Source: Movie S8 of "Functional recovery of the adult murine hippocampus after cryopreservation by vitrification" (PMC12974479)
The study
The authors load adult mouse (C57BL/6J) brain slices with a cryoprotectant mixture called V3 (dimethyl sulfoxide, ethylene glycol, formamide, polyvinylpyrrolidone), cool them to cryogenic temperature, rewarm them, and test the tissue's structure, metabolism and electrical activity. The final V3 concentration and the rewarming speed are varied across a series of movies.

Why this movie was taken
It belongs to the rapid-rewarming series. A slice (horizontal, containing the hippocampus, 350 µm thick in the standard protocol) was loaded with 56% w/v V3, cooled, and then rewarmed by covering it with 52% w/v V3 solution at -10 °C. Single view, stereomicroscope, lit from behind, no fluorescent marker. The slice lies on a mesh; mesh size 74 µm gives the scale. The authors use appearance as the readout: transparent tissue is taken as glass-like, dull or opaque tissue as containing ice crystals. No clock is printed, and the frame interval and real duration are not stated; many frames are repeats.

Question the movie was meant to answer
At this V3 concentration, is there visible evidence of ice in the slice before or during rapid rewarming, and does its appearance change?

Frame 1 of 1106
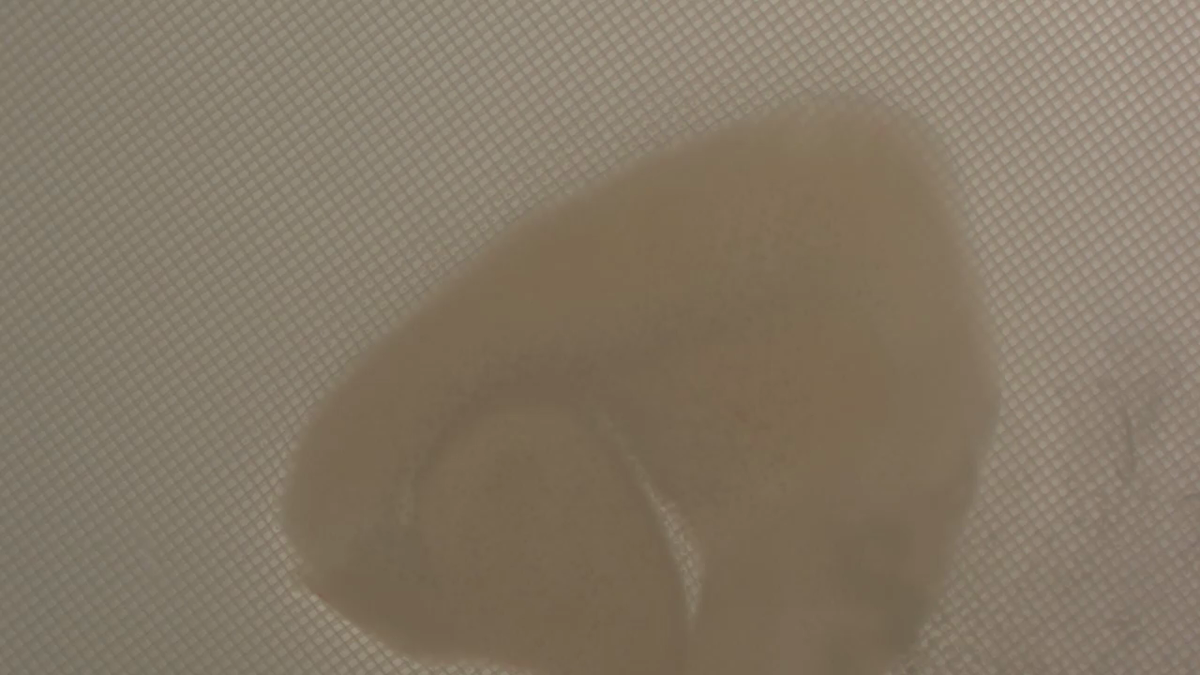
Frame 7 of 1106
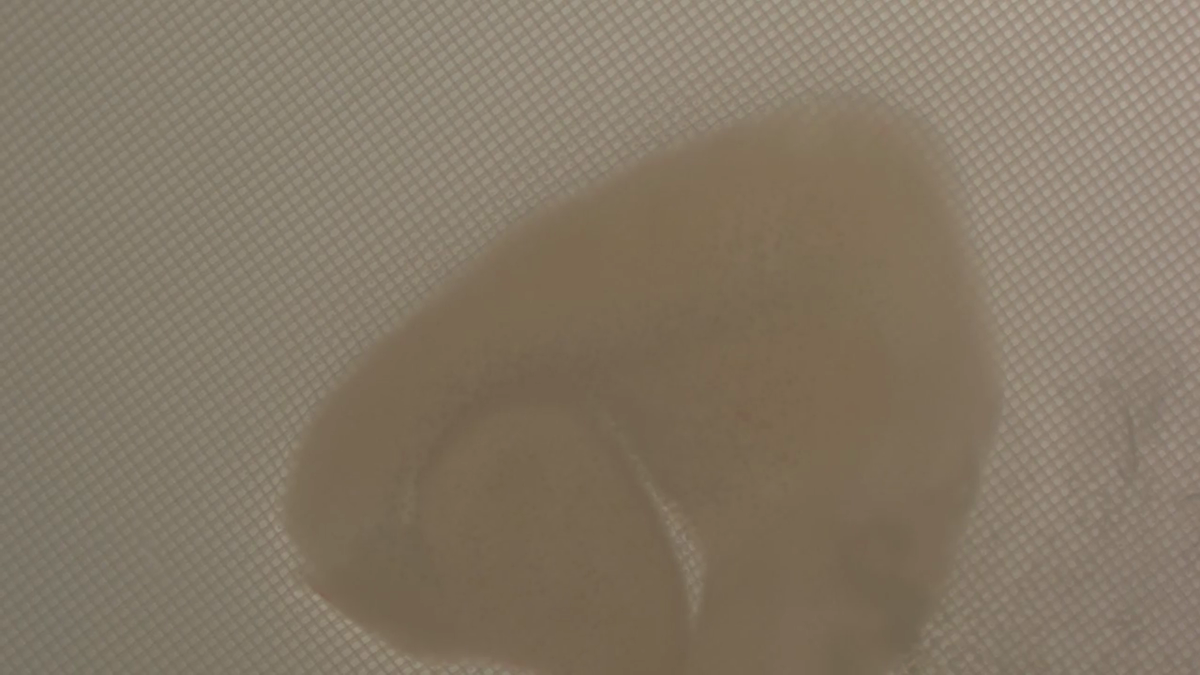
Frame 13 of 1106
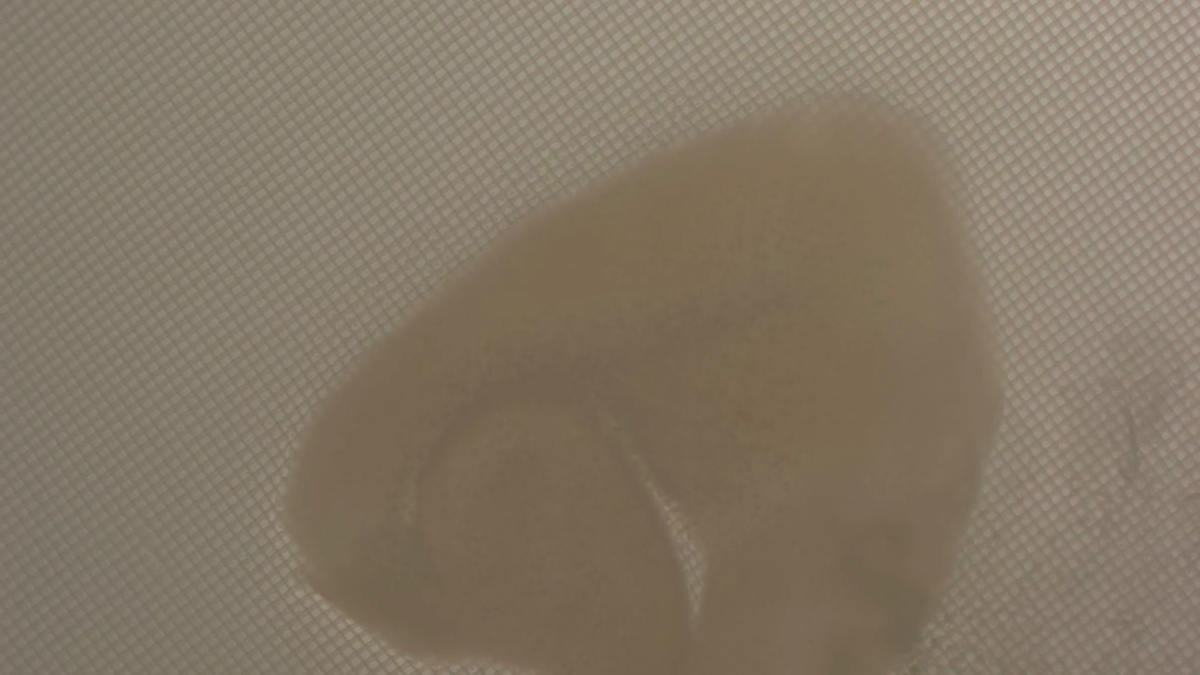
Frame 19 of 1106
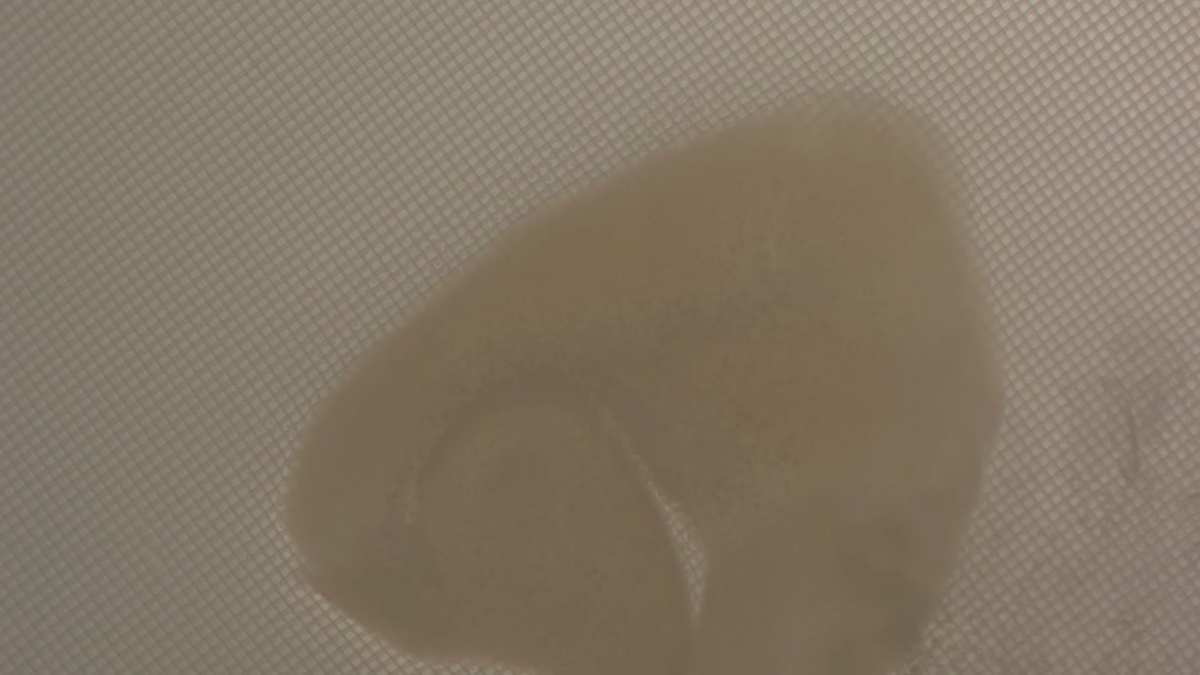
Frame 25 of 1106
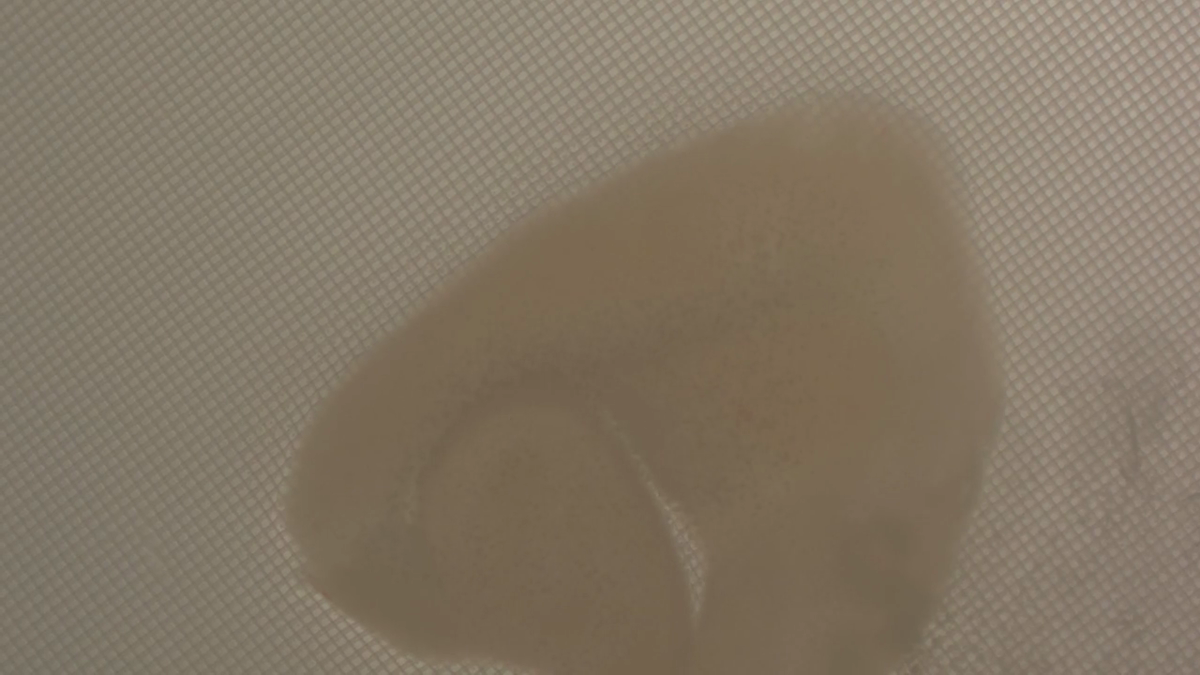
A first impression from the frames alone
Sharp dark patches are static before flooding and gone within a few frames of the bath arriving. Seen: the dark, sharply bounded lobes keep their outline from frame 1 to 136, are reduced to a remnant by about 154 and are gone by about 158-159. They do not return, even when tract contrast does. Known: ice scatters transmitted light, and tissue loaded to 56% V3 should hold no stable ice near -10 °C. Inference: local ice formed on cooling in underloaded tissue, or in residual dilute fluid, and melted on rewarming. Surface frost that was wetted away is an equal rival. This is the best candidate in the movie for ice at 56%.

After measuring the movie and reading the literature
Dark ice patches vanish when slice is flooded
In one cold mouse brain slice with too little cryoprotectant, a group of dark patches disappears for good once warmer solution floods it, which fits the ice from cooling that the authors already report for this movie.

What cannot be tested comes first: nothing here shows how deep the dark patches lie or proves that they are ice, and everything below rests on one patch group in one slice.

The observation itself is real. In the cold slice loaded with 56% V3, lobed dark patches beside the straighter margin are about 2.7 grey levels darker than nearby tissue and keep their shape from frame 1 to 145. The same mask laid at 248 other positions in the slice never matched that darkness. A pipette then hides the area. At frame 153 about half the contrast is left; by 157 it is nearly gone, and no tested shift recovers it up to frame 1105. Stirred liquid dims the picture strongly around frames 161-165, so the loss is not secure in that spell, but fibre tracts come back into view later and the patches do not. Dark grains elsewhere in the slice are lost at the same step, although blur may contribute. The speed is unknown, because the pipette vanishes and the slice jumps between frames 151 and 153.

The best explanation, at about 70%, is ice made during cooling that melted in the -10 °C solution. The authors already say so for this movie: 'Obvious crystallization from cooling phase', with cooling-phase ice absent from 58%. Their supplement also shows local ice in one region and where cryoprotectant was lost. By eye, none of the three slices at 57-59% has a lobed patch that vanishes; a difference map supports this for S10 only, since S9 and S11 changed too much in overall contrast. The lobes did not repeat in the two slow-warming movies opened, including the other 56% slice, S6, although grains that clear are plain in S5.

Frost or frozen fluid on the surface or mesh remains possible, at about one in four. Grains on the mesh touch the margin beside the lowest lobe, and similar deposits clear in S9 and S10. Smooth rather than grainy lobes lean towards ice in tissue, but one focal plane cannot decide. Local under-loading is inference.

One caution: dark midbrain patches in S6 persist to its last frame, so only darkness that clears on warming can suggest ice. The nearest other paper opened, on liver slices (PMC12821208), uses the same visual rule. Nothing new remains beyond the position of one patch group.

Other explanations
(1) Frost or frozen residual fluid on the slice surface or on the mesh beneath, melted or wetted away: about 25%, not excluded. For: grains on the mesh touch the margin beside the lowest lobe, mesh deposits in S9 and S10 clear on flooding. Mesh brightness beside the patch (116-119 against 128-129 higher up) does not decide, as late frames show a milder trend (123 against 132). Against: lobes are smooth, deposits on mesh are grainy.
(2) Anatomy or thickness hidden by haze: about 3%. For: S6 midbrain dark patches persist to its last frame, so darkness alone is not ice; haze is strong around frames 161-165. Against: tracts return in S8, the patches do not up to frame 1105.
(3) Debris, air pocket or fold carried away: about 2%; no moving object was seen, but frames around 151-153 are obscured.

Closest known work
PMC12974479 (opened; the source): the same movie, with cooling-phase ice already named in its caption. What is left as new is only the position and shape of one patch group. Nearest other paper opened, PMC12821208 (passages): liver slices on a cryomesh, transparent taken as ice-free and opaque as frozen, with ice depending on loading; different tissue, no local patches described in the passages read. PMC12474906 (abstract only): visual and X-ray micro-CT inspection for ice at litre scale.

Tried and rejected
Noise: rejected, 0 of 248 null placements matched. Registration error hiding the patch: rejected by the shift search. Haze as sole cause: rejected for late frames, not for 161-165. Permanent anatomy: rejected, no return by 1105. S6 midbrain patches as a repeat: rejected, they persist. Timing the loss: not possible at 149-153. Mesh brightness as a frost test: inconclusive. Difference maps for S9 and S11: inconclusive.

